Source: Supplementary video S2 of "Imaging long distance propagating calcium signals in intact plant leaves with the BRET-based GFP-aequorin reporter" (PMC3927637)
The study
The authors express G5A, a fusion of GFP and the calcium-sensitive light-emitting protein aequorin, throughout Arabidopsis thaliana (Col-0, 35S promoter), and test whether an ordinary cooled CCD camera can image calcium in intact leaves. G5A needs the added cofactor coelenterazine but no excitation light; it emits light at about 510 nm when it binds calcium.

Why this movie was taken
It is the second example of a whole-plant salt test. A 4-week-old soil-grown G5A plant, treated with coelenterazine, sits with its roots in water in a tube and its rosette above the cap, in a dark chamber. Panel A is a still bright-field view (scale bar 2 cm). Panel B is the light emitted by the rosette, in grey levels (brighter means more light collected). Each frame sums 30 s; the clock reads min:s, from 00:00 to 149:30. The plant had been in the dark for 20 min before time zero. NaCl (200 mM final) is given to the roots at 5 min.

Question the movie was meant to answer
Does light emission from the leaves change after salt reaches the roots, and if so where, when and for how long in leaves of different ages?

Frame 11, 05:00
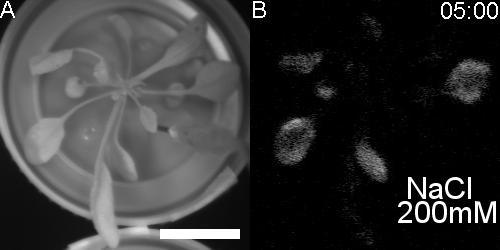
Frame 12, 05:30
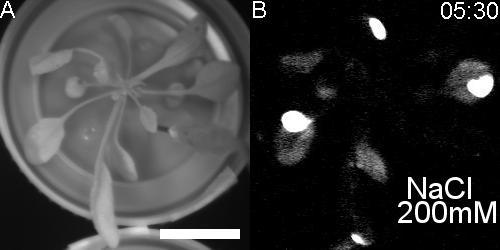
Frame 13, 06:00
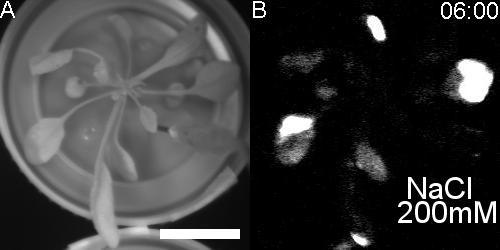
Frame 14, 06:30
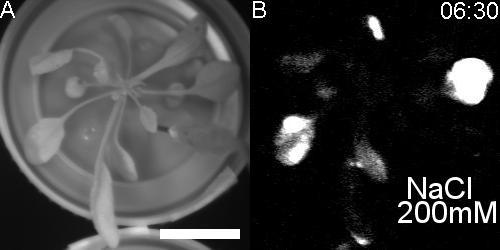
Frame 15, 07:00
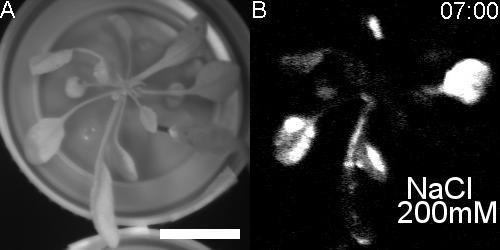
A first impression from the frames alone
Far parts of four leaves ignite within one 30 s exposure of salt, before the petioles or rosette centre. Seen: frame 11 shows no abrupt rise. Frame 12 has four separate saturated zones 1.6-3.9 cm from the centre, with petioles and centre near rest. The right-hand leaf's wave then runs toward its petiole at about 0.1 mm/s, and the centre lights only at frame 15. Known: root salt signals are expected to enter through the hypocotyl and petioles, so this order is reversed. Inference: a fast hydraulic or electrical signal may open calcium channels first where cells are most sensitive, or the leaves were jolted when salt was added. The sites lie mostly at the rosette's periphery and the left-hand glow briefly exceeds the leaf outline, so disturbance is a strong rival.

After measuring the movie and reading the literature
Four leaf ends flash before the rosette centre
In one plant, the outer parts of 4 of its leaves flashed with calcium light within 30 seconds of salt being injected at the roots, about 90 seconds before the rosette centre lit up; the flash is real, but no mock injection exists to tell whether the salt or a disturbance of the leaves caused it.

The test that would decide the cause, a mock injection with leaf movement recorded, is not among these files; what follows separates what is seen from what is guessed.

SEEN. Salt was injected at the roots at 5:00. In the next 30 s exposure, 4 of 12 measured plant regions jumped to display saturation: the long leaf's tip, the distal right leaf, the top leaf and a side margin of the left leaf, 1.6-3.7 cm from the centre. It is the largest jump in the file, with flat background and no repeated frames. The centre and right petiole stayed near rest until frame 15. The petioles were not wholly silent: one spot on the long petiole, where a small leaf lies against it, rose from 24 to 106 in the same frame, while the petiole nearer the centre did not. An inward run, about 0.07 mm/s, is clear in 1 of the 4 leaves.

At frame 15 the centre and long petiole light, and young leaves flash 2.5-3.5 min after salt, resembling S1, where petioles light at 0.5 min and young leaves at 3.5-4.5 min. So S2 looks like two events, an early distal flash and a later ordinary wave, rather than one reversed wave. The flash repeats in 0 of 1 comparable movie.

UNTESTED. I lean to disturbance of leaf parts at injection (about 48%): unconnected sites firing together, one at a leaf-leaf contact, and a left margin already active before salt. Against it: a remote syringe, no measurable shift of unlit leaf parts, and spread about 70 times faster than a trichome-touch wave. The left-leaf glow overshooting its edge in frame 12 could be movement, but its steep borders fit overexposure as well, so I no longer count it. A fast hydraulic or electrical signal (about 24%) should have shown in S1 and did not; wetting by salt (about 15%) fits the speed but needs several splashes.

IN PRINT. The paper calls S2 'analogous' in space and time, conceding different rates and kinetics. Figures 6 and 7 plot only S1; 8 and 9 a detached leaf, with one short basipetal stretch at 0.10 mm/s. The nearest paper I opened, PMC10511701, shows tip-to-petiole calcium after leaf-tip touch. What is left is one plant in which 4 leaves flashed distally before the centre: a caution about this movie, worth a controlled repeat with water, sorbitol and NaCl, leaf ends held clear, at 1 s per frame.

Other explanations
1. Fast hydraulic or electrical root signal read out first at sensitive distal sites: about 24%. For: starts with the salt; simultaneous in distant leaves; petioles mostly dark. Against: absent in S1 (0 of 1); 4 of 12 regions only; one starts at a side margin; upper-left leaf, right small leaf and young lower leaf do not respond in frame 12 (z = 1.0, 1.3, -1.1). In potato the hydraulic stem change came 3-5 min after salt, in another and larger plant. Needed test (sorbitol, electrodes): not available.

2. Salt solution wetting leaf ends by overflow or splash: about 15%. For: salt on a detached petiole raises calcium at once locally and spreads at 0.04-0.31 mm/s mean, a range that includes 0.07. Against: four separate wettings needed; no liquid seen.

3. Optical or display artefact: about 6% for the whole event. Overexposure probably enlarges the frame-12 patches, but cannot make four new sites, and the right-leaf front advances over several frames; background flat.

4. Coincident leaf activity unrelated to injection: about 7%. The left margin was already active before salt, but no comparable jump occurs elsewhere in 300 frames.

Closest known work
Nearest: PMC10511701 (opened). Touching an Arabidopsis leaf tip raises calcium that spreads to the petiole, dependent on GLR channels and trichomes. Same: tip-to-petiole direction in intact Arabidopsis. Different: deliberate touch of one leaf, no salt. Left as new: only that 4 leaves of one plant flashed distally in the frame after root salt injection, before the centre.

PMC8904797 (opened): brushing or flicking trichomes gives concentric waves at 1 um/s. Same: mechanical start on the blade. Different: about 70 times slower.

PMC10816847 (opened): root NaCl in potato triggers hydraulic and calcium waves from root to shoot. Same: root salt. Different: no distal-first flash in the passages read; hydraulic change at 3-5 min.

PMC3927637 (source, opened): petiole-first waves after root salt; one basipetal stretch at 0.10 mm/s in a detached leaf, a speed close to the 0.07 here.

Ten searches found no root-salt report of leaf ends before petioles; closed-access papers not reachable.

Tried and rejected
Left-leaf bulge as proof of movement: withdrawn, since overexposure can give it too. 'All petioles quiet': rejected, one spot on the long petiole rises in frame 12. Rim contact: circle through four sites leaves 3-6 px residuals with one spare degree of freedom, uninformative. Whole-plant jolt: unlit parts shift <=0.5 px; later apparent shifts follow brightness changes. Light leak: background flat. Repeated frames: none. Right-leaf outline growth of about 4 px: not used, its dim margin is below threshold at rest.

